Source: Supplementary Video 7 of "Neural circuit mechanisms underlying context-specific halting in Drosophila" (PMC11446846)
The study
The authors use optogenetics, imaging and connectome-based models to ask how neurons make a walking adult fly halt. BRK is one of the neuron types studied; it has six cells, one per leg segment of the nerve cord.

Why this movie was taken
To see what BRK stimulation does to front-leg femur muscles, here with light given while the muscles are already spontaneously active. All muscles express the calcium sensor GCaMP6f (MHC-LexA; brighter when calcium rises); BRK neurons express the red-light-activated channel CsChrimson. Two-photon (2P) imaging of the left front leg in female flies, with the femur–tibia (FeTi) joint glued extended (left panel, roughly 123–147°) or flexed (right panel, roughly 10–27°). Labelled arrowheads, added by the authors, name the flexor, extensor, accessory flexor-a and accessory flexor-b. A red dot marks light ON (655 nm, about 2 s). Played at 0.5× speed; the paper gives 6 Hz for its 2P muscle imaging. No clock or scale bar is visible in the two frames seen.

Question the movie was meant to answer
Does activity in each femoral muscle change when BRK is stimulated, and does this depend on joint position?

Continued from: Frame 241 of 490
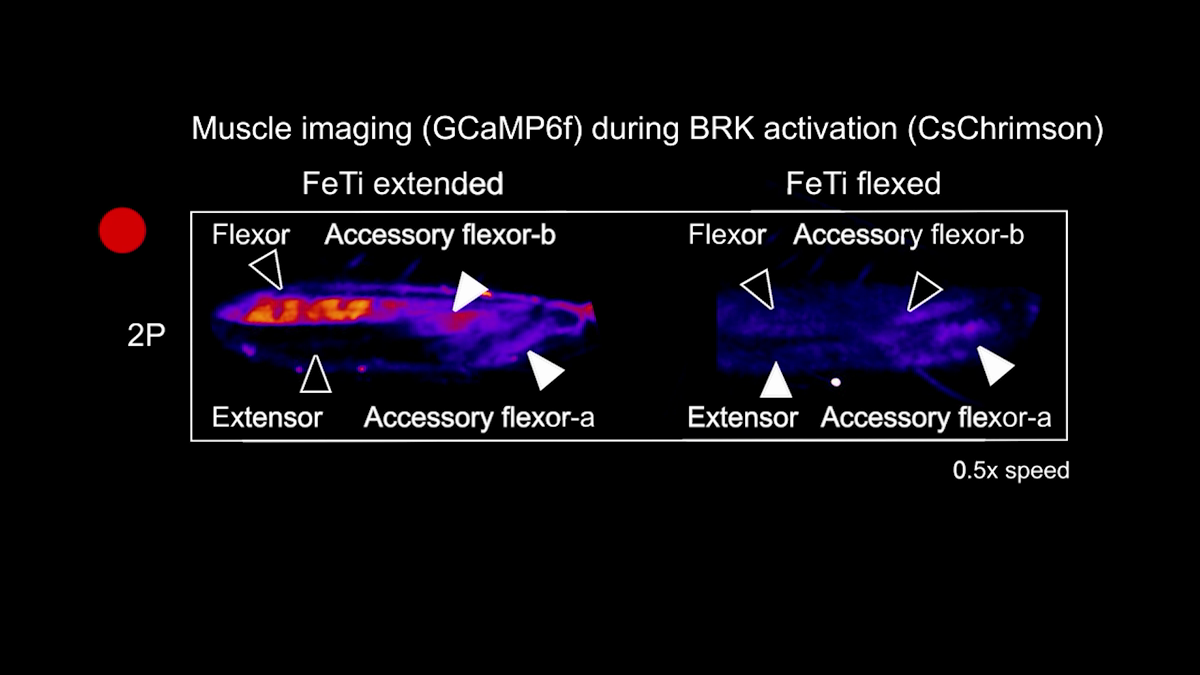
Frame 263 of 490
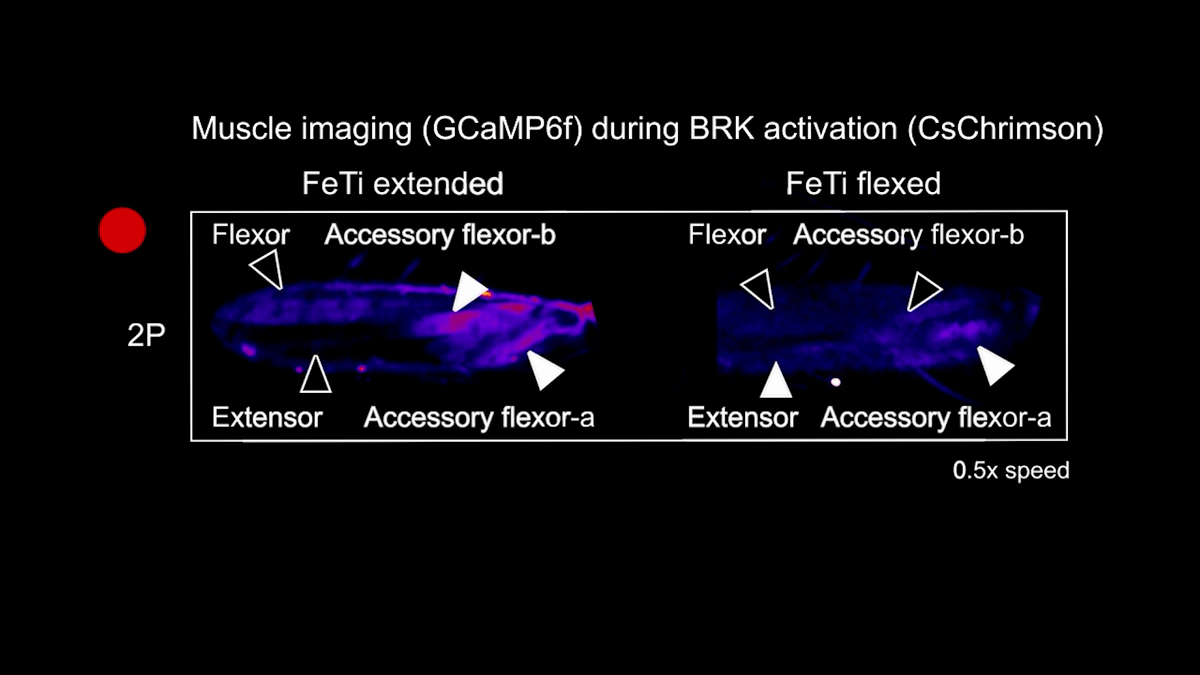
BRK stimulation now coincides with a selective shutdown of the main flexor in the extended leg, while its accessory flexors keep working. Main flexor calcium halves in the first image after light onset and halves again in the next, until its proximal bundles are barely visible. Accessory flexor-b weakens only slightly, accessory flexor-a is slightly stronger, and fibres beside accessory flexor-b near the tibia brighten clearly, so a gain change cannot explain the loss. BRK circuits probably withdraw excitation from, or inhibit, main flexor motor neurons while sparing or supporting those to the accessory flexors. That could stop vigorous flexion yet keep tension at the joint. A similar spontaneous drop earlier, and a start too close to light onset to order the two, make this suggestive, not proof. In the study's companion movie, the same light recruits both accessory flexors of a quiet extended leg and leaves the main flexor silent, so their persistence here could be partly BRK-driven.

The extensor stays dark in this leg, so there is no sign of antagonist co-contraction. In the flexed leg, residual main flexor and accessory flexor-b signal fades further, accessory flexor-a persists, and the extensor keeps only weak signal. Main flexor quieting thus occurs in both postures, but in the flexed leg it began before the light. Accessory flexor-b persists only in the extended leg, a possible posture-dependent difference confounded by the unequal starting states.

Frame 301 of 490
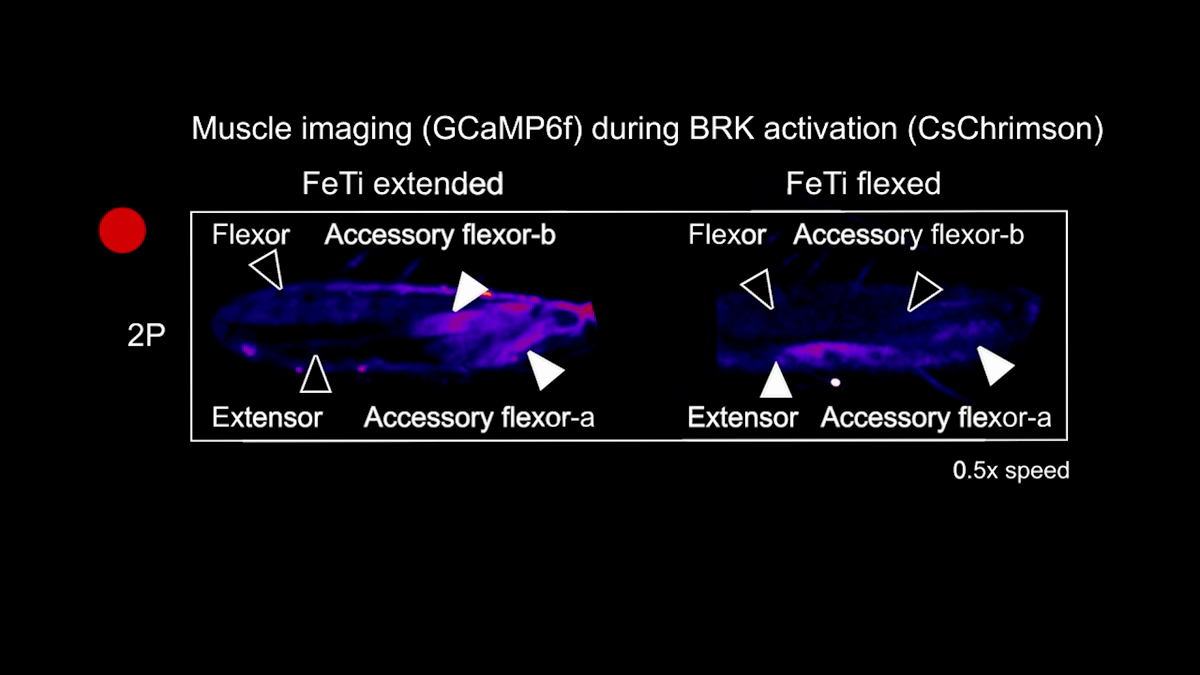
BRK stimulation now coincides with the flexed leg recruiting its extensor while most of its flexor activity falls away. Extensor calcium rises in the strip just distal to its arrowhead, in one step about two-thirds of a second after light onset and then again to a stronger level. The main flexor and accessory flexor-b sink to background; accessory flexor-a fades but stays clearly above rest. This differs from the earlier spontaneous extensor activity, which came with strong flexor drive, so it is probably BRK-related. In the study's companion movie, the same light also switches on the extensor of a quiet flexed leg, which strengthens that reading.

In the extended leg, the main flexor dims further, the accessory flexors persist and the extensor stays dark. The two legs share main flexor silencing but otherwise favour opposite muscles: extensor when flexed, accessory flexors when extended, each pulling against the glued angle. BRK may therefore strengthen a resistance reflex, with joint-angle feedback from proprioceptors selecting the motor neurons. In other recordings, passive extension excites tibia flexor motor neurons in this way [PMC7347388]. Accessory flexor-a in the flexed leg does not fit simple opposition to flexion. The delay before the extensor rises could reflect circuit build-up or the wait for competing flexor activity to subside.

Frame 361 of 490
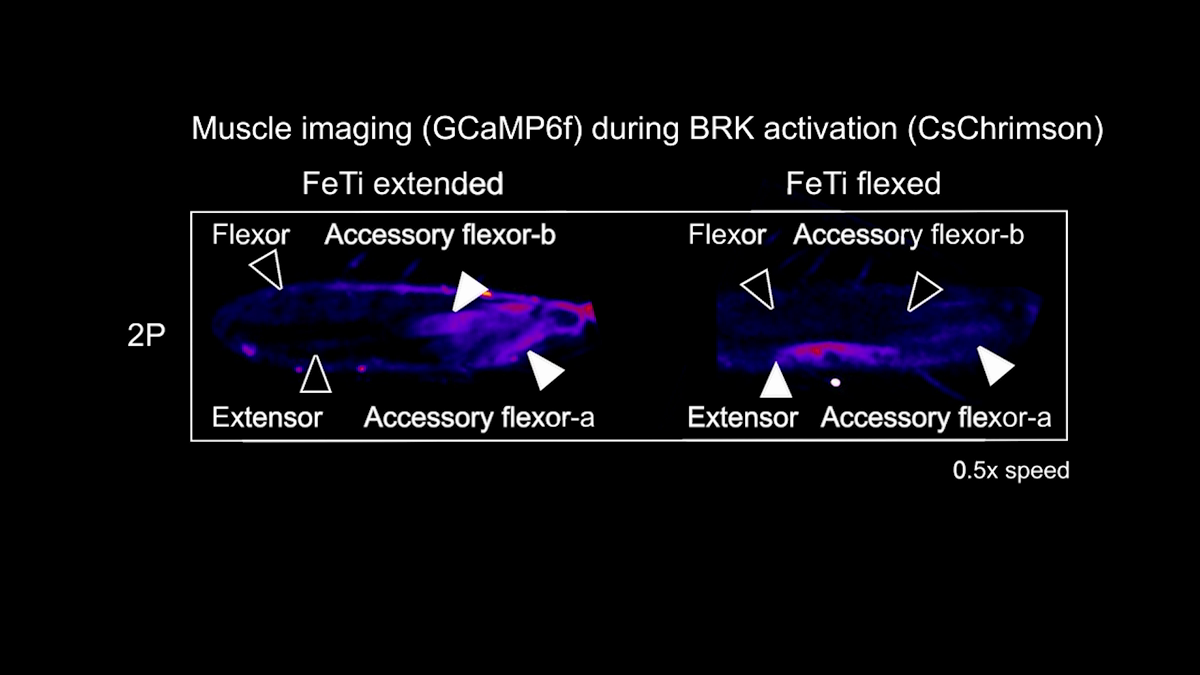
BRK stimulation sustains different muscle patterns in the two legs until the light goes off, just before the end of this interval. In the flexed leg the extensor stays active and grows brighter in the same strip, while the main flexor and accessory flexor-b remain near background. Accessory flexor-a settles at about half its level at light onset and holds there for most of the interval, dipping only slightly at the end. Extensor activity without main flexor activity, held for about the last second of stimulation, makes a brief spontaneous burst less likely and supports the resistance-reflex idea. The accessory flexor-a plateau beside it means that one small flexor may be kept on with the extensor, which would add some stiffness.

In the extended leg, both accessory flexors persist, with accessory flexor-b slightly weaker by the end. The main flexor dims a little further and the extensor stays dark. BRK therefore does not simply relax the femur: it probably keeps tension in selected muscles while removing main flexor drive.

The light has been off too briefly to test whether this depends on continued BRK firing. Extensor signal now may reflect lingering motor drive or slow GCaMP6f decay; recovery of the main flexor would be more telling.

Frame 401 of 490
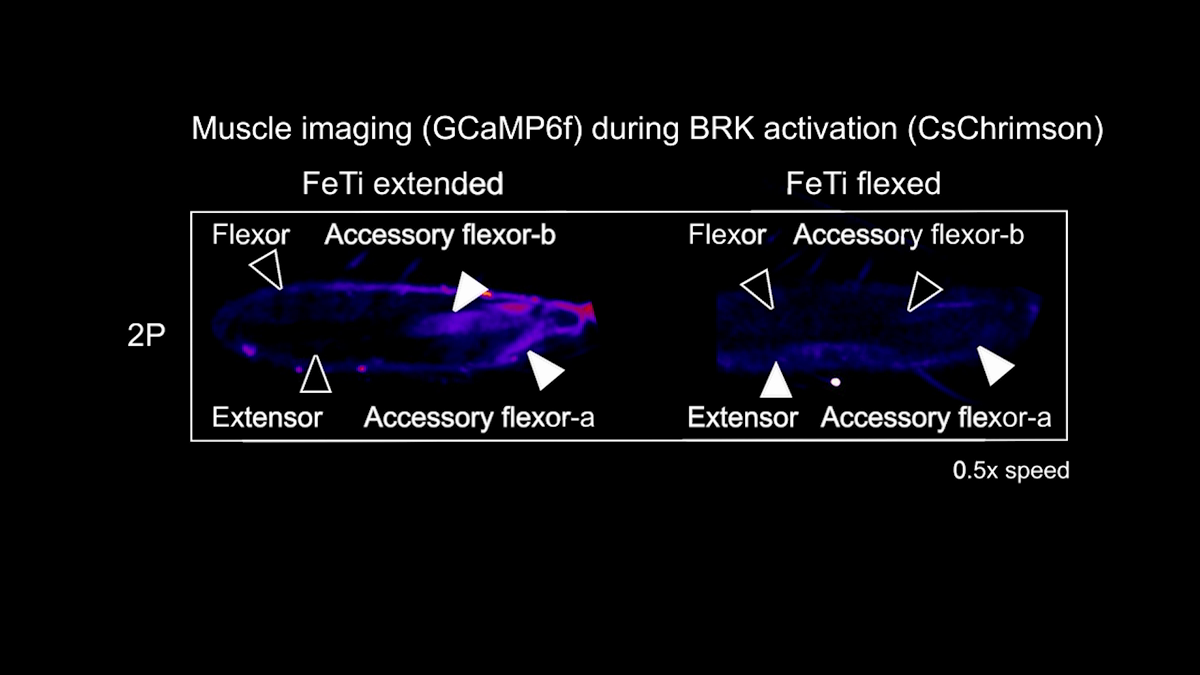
The flexed leg releases its extensor after BRK stimulation ends. The extensor loses about a fifth of its signal by the first new image, then collapses in the next, about two-thirds of a second after light-off, to a weak remnant. Passive GCaMP6f decay should be steepest soon after drive stops, so the larger second drop suggests that extensor motor neurons kept firing briefly beyond the light, through lingering BRK or downstream activity; with two images, this timing is coarse. In the study's companion widefield recording, a flexed leg's extensor likewise fades slowly and then collapses about 0.6 s after the light. The link to stimulation makes a BRK-driven extensor response more likely, though a spontaneous end remains possible.

Accessory flexor-a in the same leg gives up its remaining signal over the same two images and reaches rest. Relaxation of the extensor does not release the other flexors: the main flexor and accessory flexor-b stay near background.

In the extended leg, both accessory flexors stay active but weaken, accessory flexor-a by roughly a quarter, and the extensor stays dark. The main flexor has not recovered, leaving it unclear whether BRK's suppression outlasts stimulation or the spontaneous burst simply ended.

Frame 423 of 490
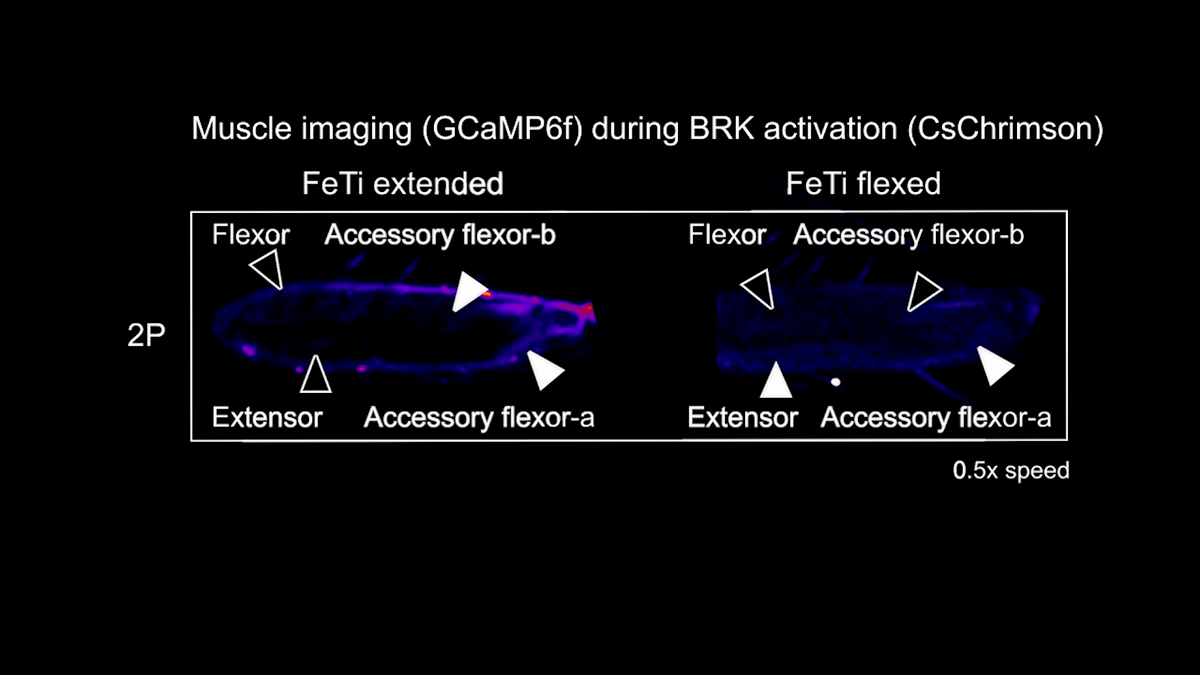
The fly with the extended joint now releases its accessory flexors, between about 0.7 and 1 second after the light went off. Accessory flexor-b loses nearly half its calcium in one imaging step, then sinks to background, leaving only a dimmer patch near the tibia. Accessory flexor-a weakens alongside it to a faint strip. The cuticle stays bright, so the muscles themselves are quieting. This synchrony suggests that their motor neurons lose shared excitation, with GCaMP6f decay smoothing the fall.

In the flexed leg, the extensor's remaining strip fades to rest. Both legs thus lose their selected muscles within a few tenths of a second of each other. That makes it more likely that BRK's lingering effect also sustained the accessory flexors, even though they were active before the light. In the study's companion movie, accessory flexors that BRK had recruited from rest also outlast the light, by close to a second. A spontaneous end here remains possible. The main flexor stays silent in both legs: ending BRK stimulation has not brought its earlier bursts back.

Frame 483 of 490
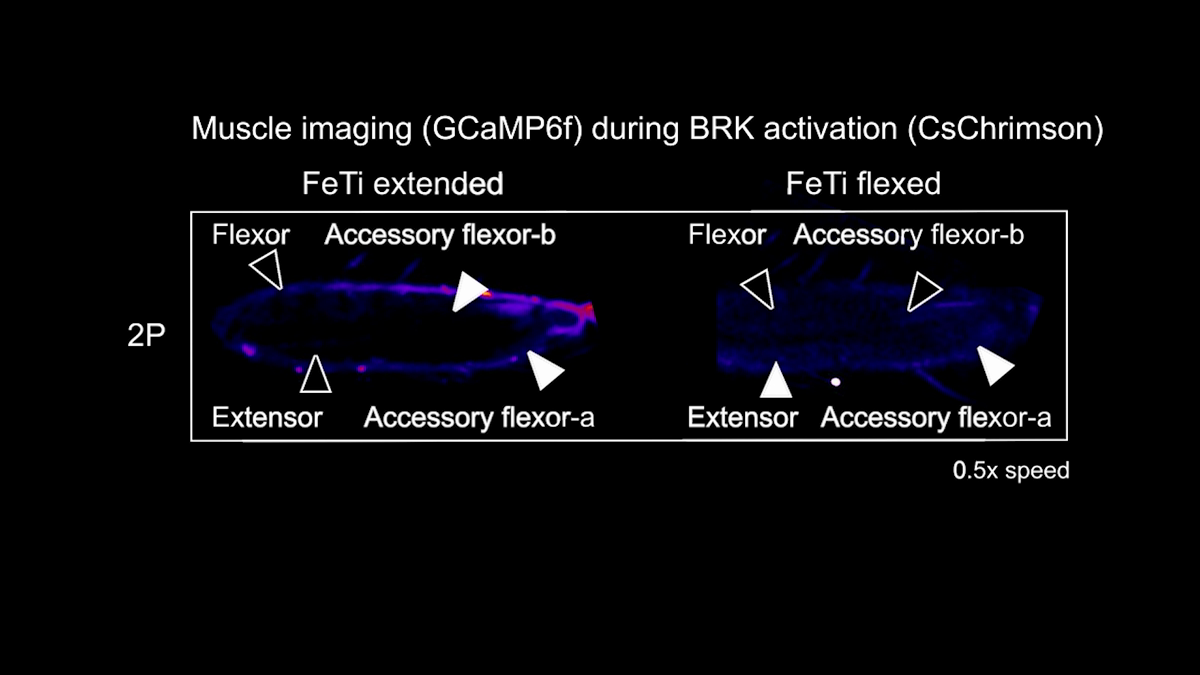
The fly's femoral muscles settle back toward rest in both legs, about two seconds after BRK stimulation ended. In the extended leg, accessory flexor-a loses the last of its faint strip over three images, a small, smooth decline that probably reflects calcium clearance and GCaMP6f decay after its motor neurons stopped firing. The patch beside accessory flexor-b near the tibia dims only slightly and stays about one and a half times as bright as before the first burst. Resting fluorescence alone does not explain that; a few distal fibres probably keep weak tonic activity or clear their calcium slowly.

The flexed leg stays quiet in all four muscles, and no main flexor burst or rebound appears in either leg. Apart from that distal patch, BRK's posture-dependent muscle patterns leave no lasting activity here. Continued main flexor silence could mean that suppression outlasts the light, but both legs were also silent before their spontaneous bursts began, so the fly may simply have stopped trying to move. The resistance-reflex reading remains plausible; separating it from spontaneous change needs repeated trials and unstimulated controls.

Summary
Femur muscles move the fly's tibia: the extensor opens the joint, and the main and accessory flexors close it. Motor neurons raise muscle calcium, which GCaMP6f reports; BRK can act only through nerve-cord circuits upstream of them. Times assume about 60 frames per real second, inferred from the roughly 2 s light; each leg's image then renews about three times per second.

Both legs start quiet. Spontaneous flexor activity begins by 0.7 s (flexed) and 1.7 s (extended). In the flexed leg the main flexor and accessory flexor-b burst twice, accessory flexor-a comes on at 1 s and stays on, and the extensor co-contracts near 3.4 s. The extended leg mainly modulates its main flexor.

Light is on from about 4 to 6 s. In the extended leg the main flexor falls nearly silent while both accessory flexors persist. In the flexed leg the main flexor and accessory flexor-b fade, accessory flexor-a drops to about half, and the extensor rises from 4.7 s. After light-off, the extensor collapses near 6.7 s and the extended leg's accessory flexors between 6.7 and 7.1 s; both legs then settle near rest, consistent with BRK circuits selecting muscles by posture.

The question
Partly answered. Activity changes during BRK stimulation, and the pattern differs with posture. Between frames 223 and 301 the extended leg's main flexor goes from its brightest to nearly dark, both accessory flexors persist and the extensor stays dark. In the flexed leg, main flexor and accessory flexor-b go dark, accessory flexor-a weakens but remains, and the extensor brightens; frame 361 shows this sustained.

Main flexor loss is common to both postures; extensor and accessory flexor-b activity differ. However, the flexed leg's flexors were already falling before light, the extended leg's flexor halves in an image too close to light onset to order the two, a similar drop occurred spontaneously (frame 143), starting states were unequal, and each posture has one trial without an unstimulated control. The study's companion movie supports the pattern: from quiet muscles, the same light recruits accessory flexors a and b when extended, and the extensor plus accessory flexor-a when flexed, with the main flexor silent in both.

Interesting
1. Flexors do not act as one pool. Before light in the flexed leg, accessory flexor-a stays on steadily while the other two switch off and on together; in the extended leg the main flexor swings while both accessory flexors hold. Premotor inputs may be separate and flexibly combined. The dissociation is clear; its circuit cause is a guess. Record identified motor neurons together, and compare their premotor inputs in the connectome.

2. Selected muscles outlast the light by roughly 0.6–1 s, and their steepest fall comes late rather than at light-off. The companion movie shows similar persistence in the accessory flexors and in one of two extensor recordings. BRK or downstream circuits may keep firing. Moderate confidence, limited by the coarse sampling. Record BRK and motor neurons electrically, vary light duration, and silence BRK at light-off.

3. BRK may strengthen a proprioceptive resistance reflex: the extensor when flexed and the accessory flexors when extended would oppose the imposed angle. In other work, passive extension excites tibia flexor motor neurons, most strongly the slow ones, and the reflex can reverse while a fly pulls actively [PMC7347388]. Low to moderate confidence: accessory flexor-a does not oppose flexion, yet it persists at half level here and is recruited with the extensor in the companion movie, where solid arrowheads mark muscles active during BRK stimulation. BRK may thus add a common accessory flexor-a drive to a posture-selected muscle, stiffening the joint. Step one leg through several angles, with and without femoral chordotonal neurons silenced.

